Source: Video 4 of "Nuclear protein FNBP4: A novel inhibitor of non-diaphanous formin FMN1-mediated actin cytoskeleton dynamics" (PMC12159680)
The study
The authors use purified proteins to ask whether FNBP4, which binds FMN1, alters what FMN1 does to actin filaments (nucleation, elongation, bundling). They also examine where FNBP4 sits in cells.

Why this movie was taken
It is one of a set of TIRF nucleation assays comparing actin alone with actin plus FMN1 and/or FNBP4 fragments. Here there are no cells and no FMN1: purified rabbit muscle actin monomers (2 µM before final dilution in TIRF buffer) are mixed with 400 nM WW1-WW2 FNBP4, a bacterially expressed fragment of human FNBP4 (amino acids 214–629). Rhodamine–phalloidin, which binds filamentous actin, is the only fluorescent label, shown in white on black. The coverslip is coated with poly-L-lysine. Single panel, labelled "+ WW1-WW2 FNBP4". One image every 10 s for 10 min (61 images; the file repeats frames); printed clock 00:00 to 10:00 (min:s). Room temperature. Scale bar 10 µm.

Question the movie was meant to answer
Does this FNBP4 fragment, without formin, affect actin filament assembly, judged by the number of filaments in the field over time?

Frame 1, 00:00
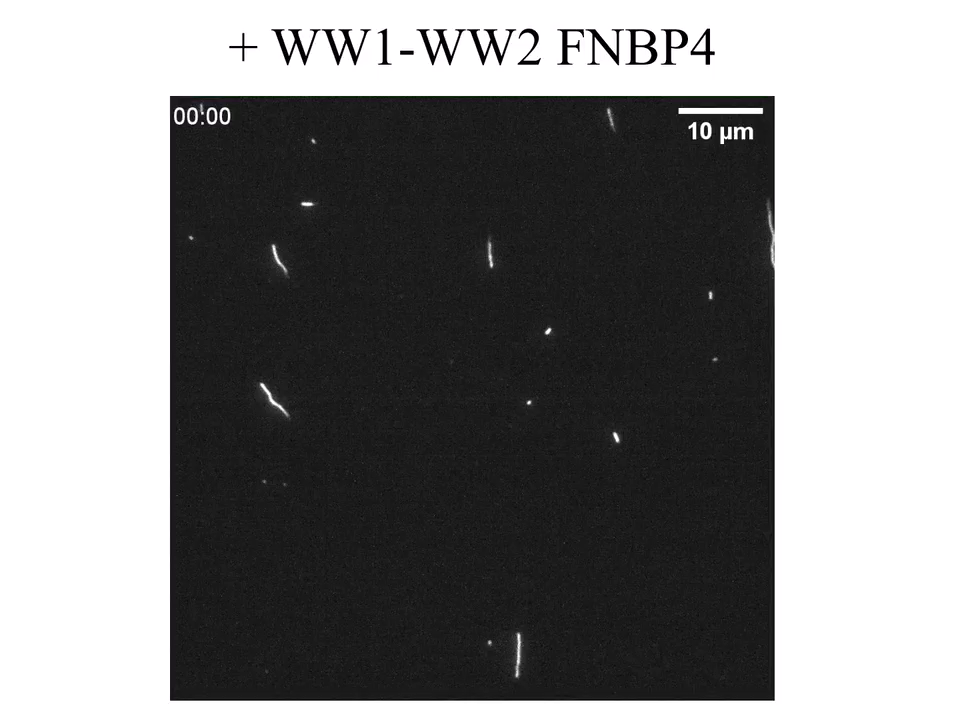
Purified muscle actin is assembling on its own here, with no formin to help. Actin monomers join readily onto an existing filament, mainly at its barbed end, but dimers and trimers fall apart quickly, so starting a new filament is the slow step. Formins such as FMN1 ease that step through their FH2 domains. The FNBP4 fragment carries WW domains, which typically bind proline-rich stretches such as those in formin FH1 domains, and it has no known actin-nucleating domain. This control asks whether it nevertheless changes how many filaments form.

Rhodamine–phalloidin reports filamentous actin and leaves monomers dark. It also stabilises filaments and small oligomers, and poly-L-lysine holds filaments on the glass, so both could raise the count independently of FNBP4.

Polymer is already present but sparse: a handful of separate filaments, the longest fully in view about 5.5 µm (roughly 2,000 subunits), another stretch of over 6 µm cut off by the field's edge, plus short rods and dots that are probably young filaments or small actin clusters. Filaments this long suggest that assembly began before the clock did. Some filaments fade toward one end, probably where they rise out of the thin TIRF layer and are not yet fully attached. One frame cannot show growth, and FNBP4's effect needs the actin-alone comparison.

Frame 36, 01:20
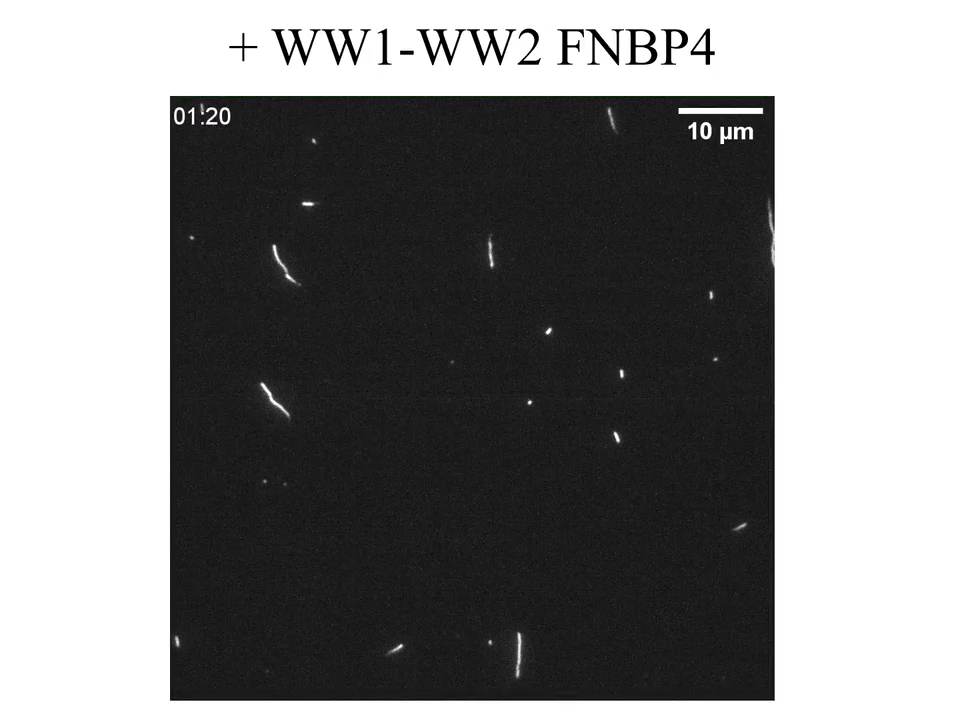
Ready-made filaments are probably reaching the glass from solution, with little sign of assembly at the surface. Four new filaments, about 1–2 µm long, appear between 00:20 and 00:40, then hold their length. Building 2 µm (roughly 740 subunits) in 20 s would take more than 3 µM actin at known barbed-end rates, above even the undiluted 2 µM, so these filaments most likely formed earlier and were captured by poly-L-lysine.

One curved filament gains about 2 µm at its fading end, faintly at 00:40 and brightly by 00:50, then stops. Its kinked new stretch is probably a dangling tail settling into the TIRF layer, or a second filament landing end to end.

The other attached filaments show no clear growth in 80 s. Free monomer may be near the critical concentration, or surface contact and phalloidin may hinder their ends. The short rods I called young filaments have not lengthened either, which weakens that reading. The rising count therefore need not mean nucleation by the FNBP4 fragment.

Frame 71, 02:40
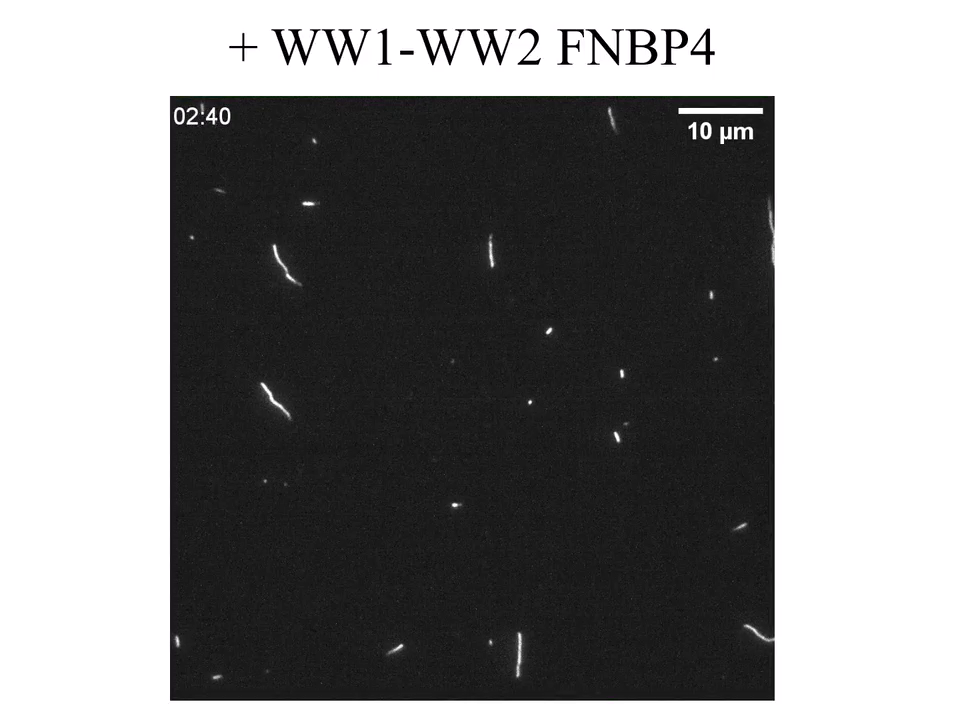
Filaments already built in solution are still being captured by the poly-L-lysine, and one arrival now makes this hard to doubt. Between 01:20 and 01:30 a curved filament appears at the field's edge with about 4 µm in view, then stays put. Adding those roughly 1,500 subunits in 10 s would need about 13 µM actin at known barbed-end rates, several times what was supplied.

Four smaller pieces join it: a short filament by 01:30, a faint speck by 02:00, a bright rod by 02:20 and a dim filament by 02:40. The dim ones are probably only partly within the TIRF layer. None of the attached filaments clearly lengthens, shrinks or leaves, so the surface acts as a nearly one-way trap.

The count therefore reports filaments made in solution multiplied by how readily they stick. FNBP4 could in principle affect either, but these sparse, stepwise arrivals give no sign of strong nucleation.

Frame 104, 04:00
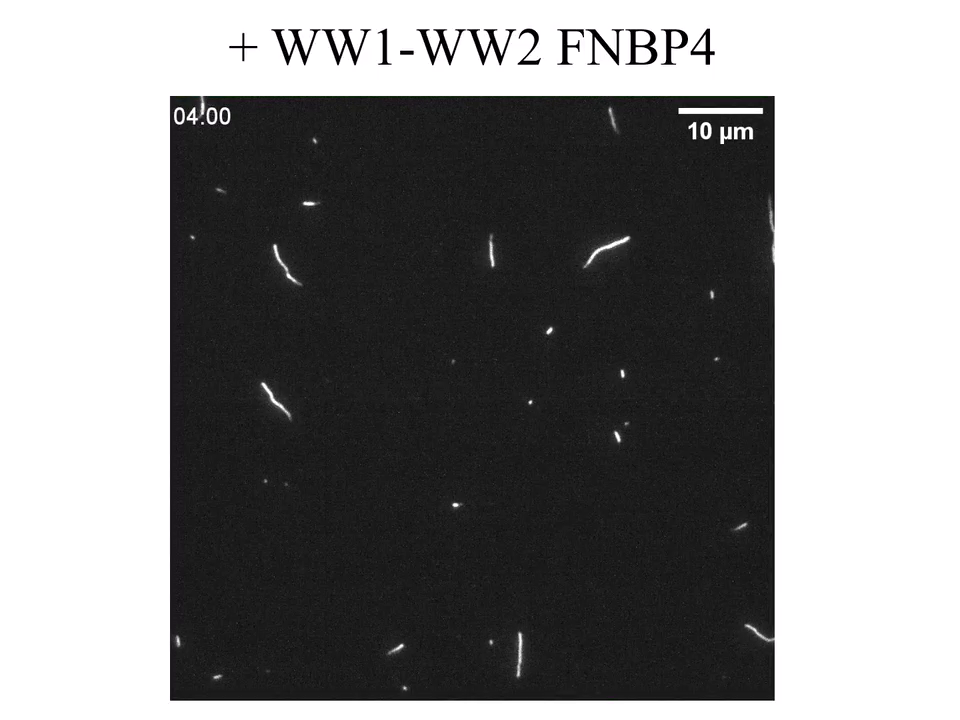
Actin filaments are still being caught from solution, but at irregular intervals: nothing clearly new sticks for about 50 s. Then, between 03:30 and 03:40, a filament at the field's edge, partly hidden by the clock, brightens throughout and gains close to 1 µm at both ends in one step. The pointed end adds subunits about ten times more slowly than the barbed end (PMC4375888), so growth could not do this at the supplied actin; a second filament probably landed along the first, or two loose ends settled together.

Between 03:50 and 04:00 the longest filament fully in view so far appears whole. It is about 6 µm long (some 2,200 subunits), and building it in 10 s would take nearly 20 µM actin at known barbed-end rates, so it too was almost certainly made beforehand. It looks bright and thick with a dim tail at one end. It may be two filaments lying side by side or simply one in close contact with the glass; a single example cannot show bundling by FNBP4. A small dot also lands by 04:00.

The other attached filaments show no clear growth, so these arrivals add polymer at the surface without indicating new nucleation there.

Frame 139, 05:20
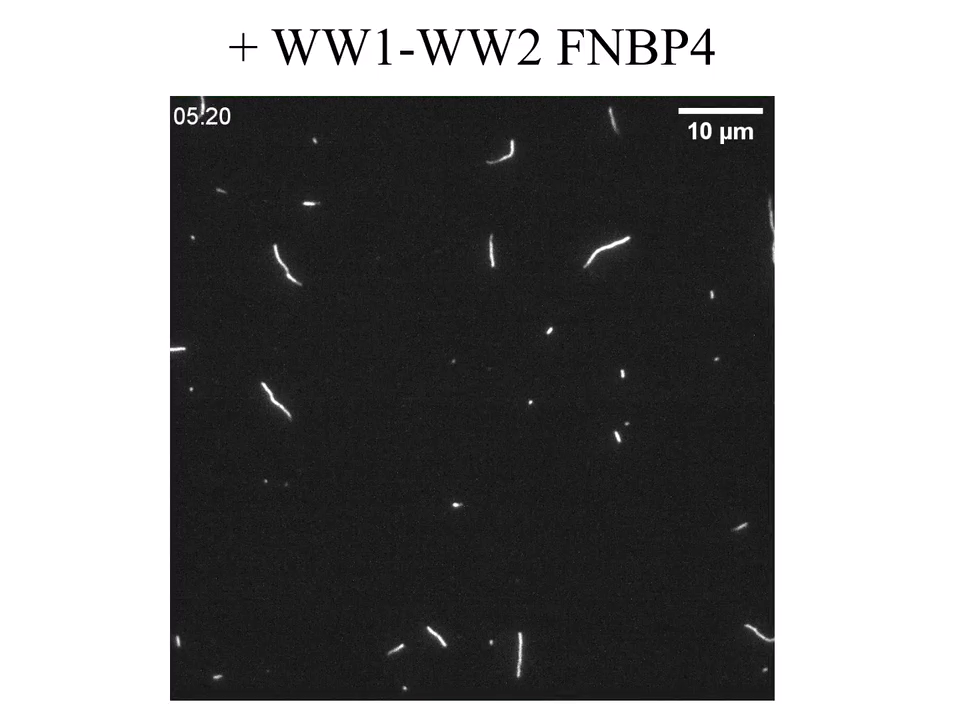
Actin filaments preformed in solution keep landing and sticking, now more often than in the preceding 80 s, though numbers this small could vary by chance. A hooked filament of about 4.5 µm appears whole between 04:20 and 04:30, and another of about 3 µm between 04:50 and 05:00. Building either in 10 s would take roughly 10 µM actin or more, so both fit capture. A shorter piece at the field's edge and two small dots also arrive.

The hook turns nearly a right angle within about 1 µm. Actin's persistence length is about 10 µm, longer with phalloidin, so thermal bending alone would rarely do this. Poly-L-lysine probably pinned the filament in a bent shape as it landed, although two filaments meeting end to end could look the same. Its dim arm has not lengthened by 05:20.

Recent arrivals include longer filaments than the first ones, perhaps because filaments in solution are elongating or annealing, but the sample is too small to tell. None of this requires nucleation by FNBP4.

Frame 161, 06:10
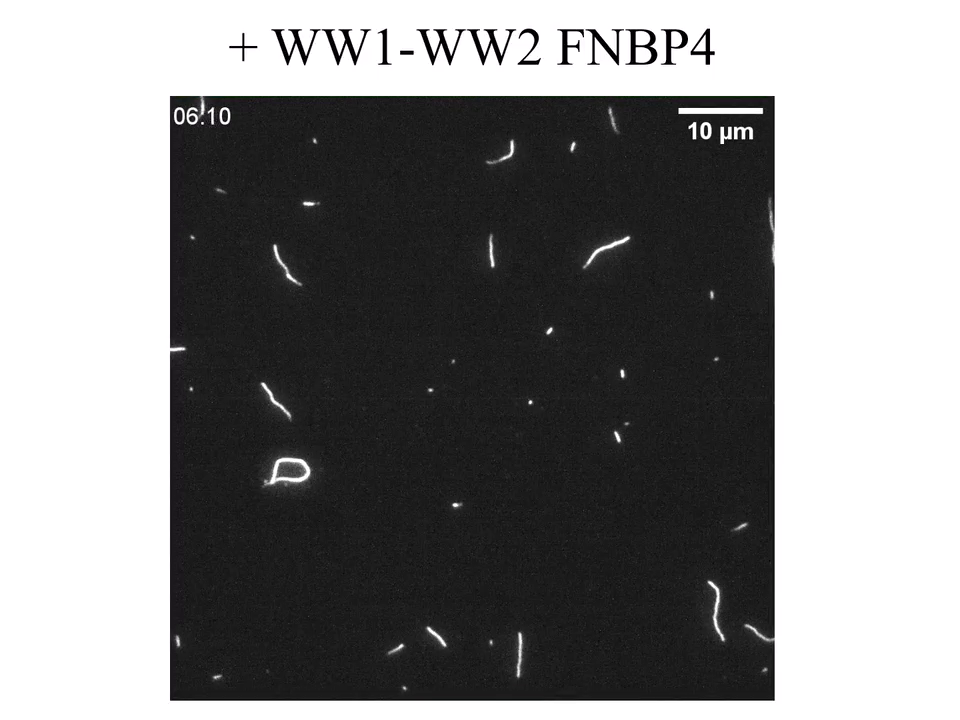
Two long actin filaments come down onto the glass in stages, one end or segment before the rest. A filament near the field's edge shows about 3.5 µm at 05:40 and twice that by 05:50. A larger one shows a 6–7 µm hook at 06:00 and a closed loop about 12 µm around by 06:10, with a short dim tail where it closes. Adding the loop's last 5 µm in 10 s would need over 15 µM actin, so poly-L-lysine most likely pulled down the dangling remainder. This supports my earlier tail-settling reading.

The loop settles beside two faint specks that were already stuck there: one meets the dim tail at the closing corner, the other lies just outside the loop. The hook had touched neither, so they need not have tethered it. Bends near 1 µm in radius cost a filament many times thermal energy, so adhesion probably holds the shape. The loop is also unusually bright: possibly several filaments together, but this cannot be assigned to FNBP4.

A short rod and a dot also land; older filaments show no clear growth. These are the longest arrivals yet, which hints at elongation or annealing in solution rather than many new nuclei, though two filaments are few.

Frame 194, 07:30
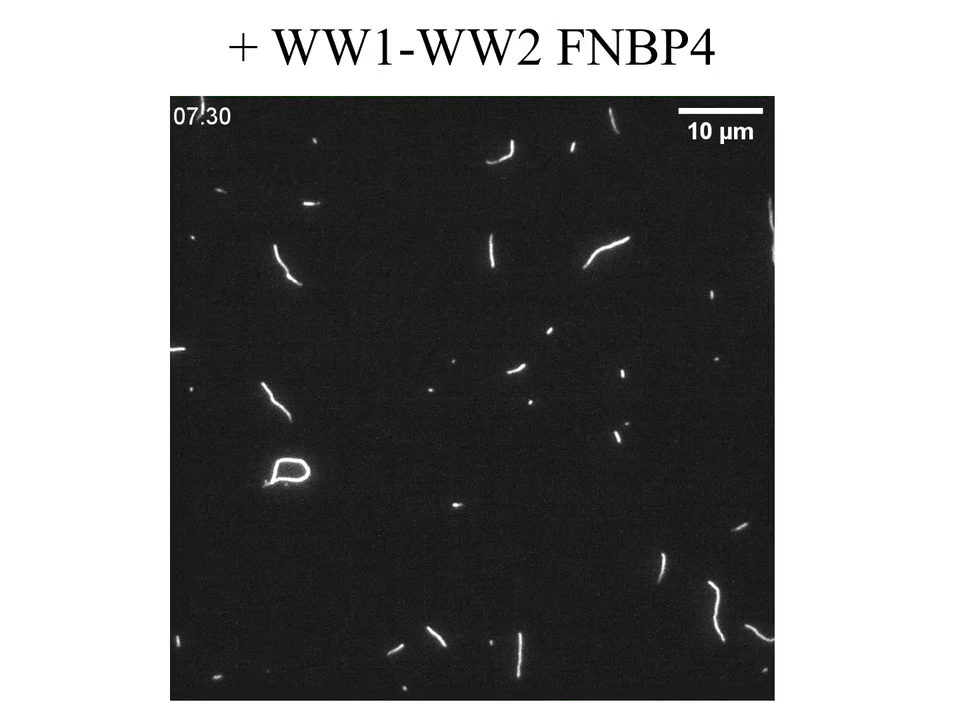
Actin capture from solution has slowed: only two filaments join the surface in 80 s. One of about 2.3 µm appears between 06:10 and 06:20 and then holds its length; another of about 3.5 µm, dim at one end, appears between 07:10 and 07:20. Building them in 10 s each would take roughly 7 and 11 µM actin, so both were probably preformed. Neither is especially long, so the earlier drift toward longer arrivals, and the elongation or annealing I inferred from it, now looks less secure.

Attached filaments show no clear growth. A free barbed end with only 0.2 µM monomer above the critical concentration should add about 0.5 µm in 80 s, enough to notice, so monomer is probably nearly used up or the ends are blocked by the surface. The loop also keeps its tight bends, consistent with poly-L-lysine pinning it along its length. With no burst of new filaments, the FNBP4 fragment still shows no sign of strong nucleation, though the actin-alone comparison must decide.

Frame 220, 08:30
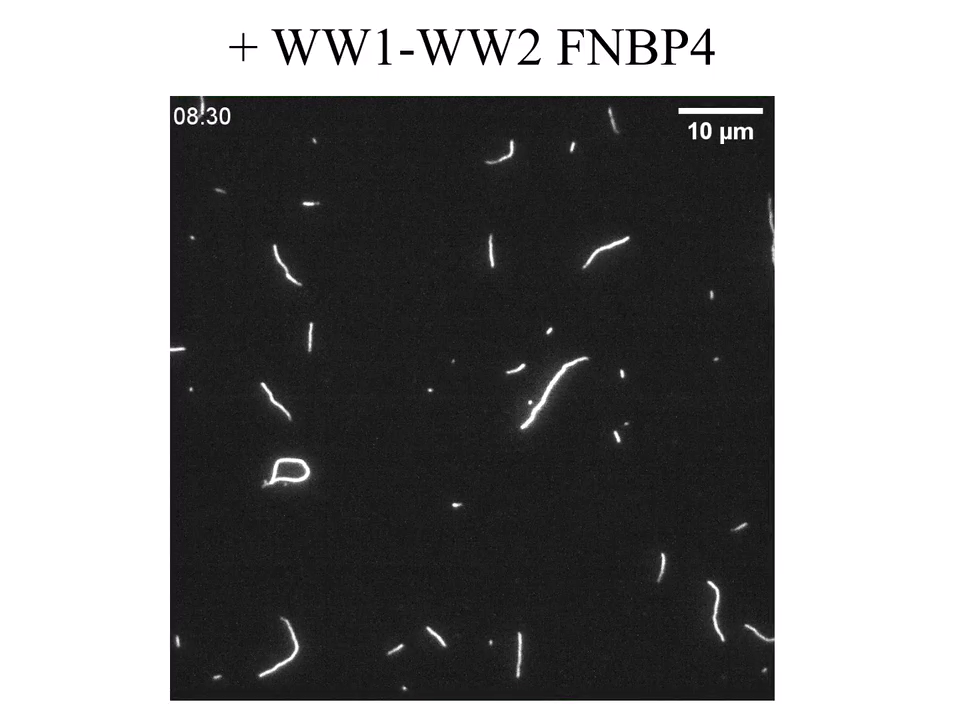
Actin polymer reaches the glass mostly as very long pieces now, so surface polymer rises much faster than the filament count: only three filaments join, but they bring about 25 µm. A bent filament of about 9 µm appears whole between 07:30 and 07:40 and then stays unchanged. The longest lands in stages: about 3.5 µm shows at 08:20 and about 12 µm by 08:30. Polymerising that extra 8.5 µm in 10 s would need over 25 µM actin, so poly-L-lysine almost certainly pulled down the rest of a filament already tethered at one end. A straight piece of about 3 µm appears whole by 08:30.

The long filament's thick, bright body and thinner end could mean several filaments side by side, or uneven contact with the glass.

These arrivals revive the trend toward length that I doubted at 07:30. Elongation or annealing in solution could explain it, but long filaments also diffuse more slowly and may simply arrive later. Neither needs extra nucleation by the FNBP4 fragment.

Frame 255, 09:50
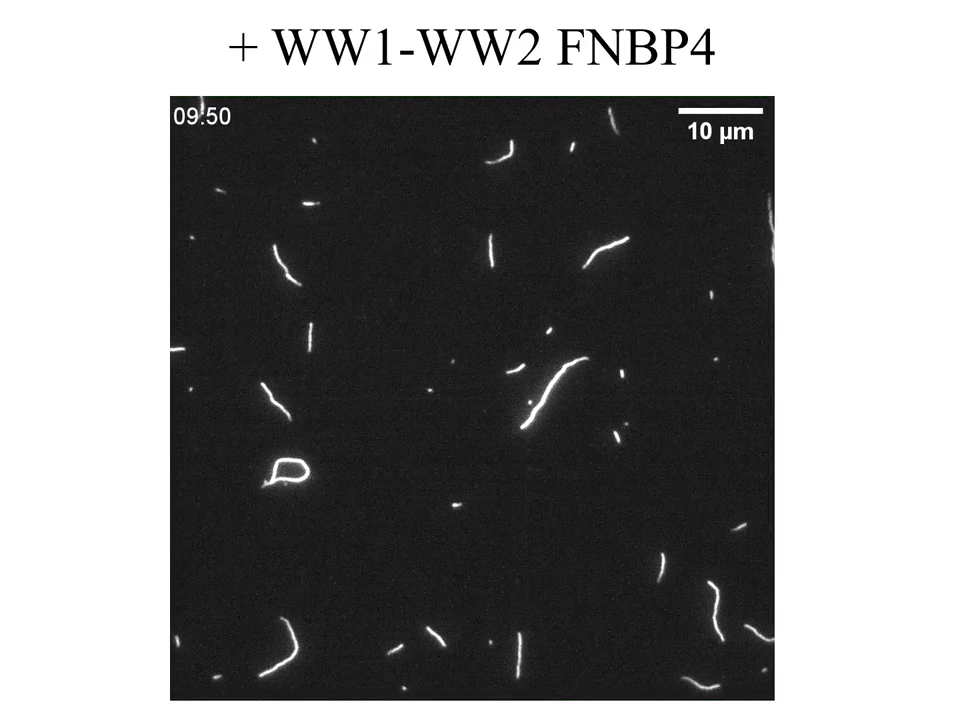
Capture of preformed actin has almost stalled: for at least 60 s nothing clearly new sticks, then one curved filament appears whole between 09:30 and 09:40. It is almost 5 µm long (about 1,800 subunits), and building it in 10 s would need roughly 15 µM actin, so it too was probably made in solution. Single arrivals this sparse cannot show whether the supply is running low.

The longest filament, about 12 µm, has not lengthened since it landed, as expected if its last stretch settled rather than grew. Other attached filaments neither clearly grow nor shrink. Phalloidin strongly slows subunit loss, so their stability does not require monomer to sit exactly at the critical concentration; depleted monomer or blocked ends would both fit.

Near the end, the field holds about 40 objects, about half of them longer than 2 µm, gathered piecemeal. This movie gives no sign that the FNBP4 fragment nucleates strongly, but only the actin-alone count can exclude a modest effect.

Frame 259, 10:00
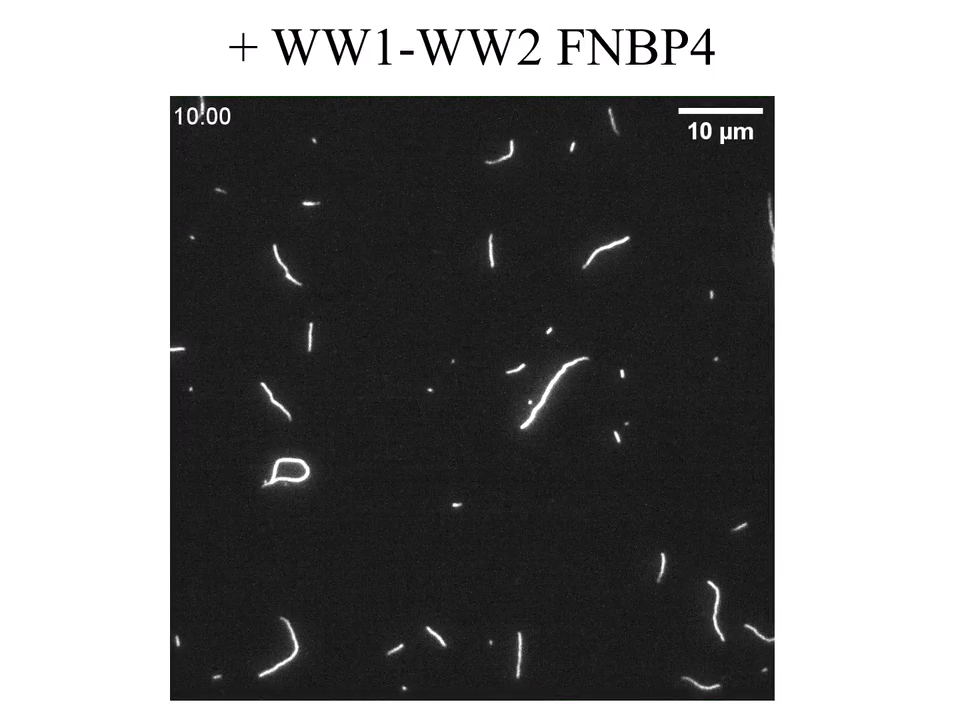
The actin at the surface does not visibly change in this last 10 s: no filament lands, leaves, lengthens or shortens, and the loop and the 12 µm filament keep their shapes. Such a short interval says little about growth by itself, since even 0.2 µM monomer above the critical concentration would add only about 0.06 µm, below what TIRF can resolve. The stronger evidence is what long-attached filaments have done: most have held their length, and a few dim ends have crept out by only about 0.4–0.6 µm in ten minutes. Settling could explain even that; if it is growth, it needs only about 0.03 µM monomer above the critical concentration. The ends are therefore probably blocked or short of monomer.

The movie ends with a sparse set of filaments, mostly made in solution and trapped by poly-L-lysine. With the FNBP4 fragment and no formin, filament number rises slowly and never in a burst, which argues against strong nucleation. The paper's actin-alone movie ends with a similar number in an equal field, which supports that reading, although one field each cannot exclude a weak effect. Any effect on FMN1 is not tested here.

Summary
Actin monomers rarely form a stable nucleus on their own but readily extend existing filaments. Here muscle actin assembles with the FNBP4 fragment and no formin, and rhodamine–phalloidin reports the polymer. About 20 filaments, rods and dots are already on the glass at 00:00, so assembly probably began earlier. Over ten minutes the count roughly doubles, to about 40, in small irregular steps. Most new filaments appear at full length within one 10 s interval, faster than the supplied actin could polymerise, so they were probably built in solution and caught by poly-L-lysine. Some landed in stages: a loop about 12 µm around (06:00–06:10) and a filament about 12 µm long (08:20–08:30). Later arrivals include the longest filaments. Once attached, filaments neither clearly grow, shrink nor leave. The exceptions are sudden gains (00:50, 03:40), probably settling tails or further filaments landing, and a creep of about half a micrometre at a few dim ends over ten minutes. Arrivals nearly stop after 08:30, with one curved filament landing by 09:40.

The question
The movie by itself answers only partly, but the paper's other movies help. With 400 nM FNBP4 fragment and no formin, filaments stay sparse and never appear in a burst. Counted the same way in fields of equal size, objects rise from about 17 to 42 here and from about 14 to 44 in actin alone, whereas FH1-FH2 FMN1 takes them from about 25 to 85. The assay therefore detects a real nucleator, and the fragment looks like actin alone, in line with the authors' conclusion of no effect. One field per condition cannot exclude weak stimulation or inhibition; polymer covering the glass ends somewhat lower than in actin alone, but a few long filaments could account for that. The count also mixes nucleation with capture by the glass, and phalloidin can stabilise nuclei. Elongation cannot be judged, because attached filaments hardly grow. Any effect on FMN1 is untested in this movie.

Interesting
First, attached filaments hardly elongate, while long ones keep arriving. Actin alone behaves the same way: filaments attached there also keep their length, so the stasis does not need FNBP4. Monomer may be nearly used up or diluted, or the surface or phalloidin may block the ends. I am confident of the stasis, not its cause. Adding fresh, differently labelled monomer would show whether the ends can grow, and sparse biotin tethers would reduce surface effects.

Second, the loop (06:10) and the 12 µm filament (08:30) are unusually bright and thick. They could be bundles, or single filaments lying very close to the glass; the display saturates along them, so brightness cannot count filaments. Actin alone also shows some thick, bright pieces, so FNBP4 need not be involved. Calibrated single-filament intensity, electron microscopy or low-speed sedimentation, with and without the fragment, would test this.

Third, the longest filaments arrive late here. Elongation or end-to-end annealing in solution could explain it, as could slower diffusion of long filaments. Confidence is low with so few events, and lower because actin alone caught a filament of about 9 µm, also in two stages, by 03:20. Mixing two colours of preformed filaments would reveal annealing, and sampling the solution at intervals would give its length distribution.

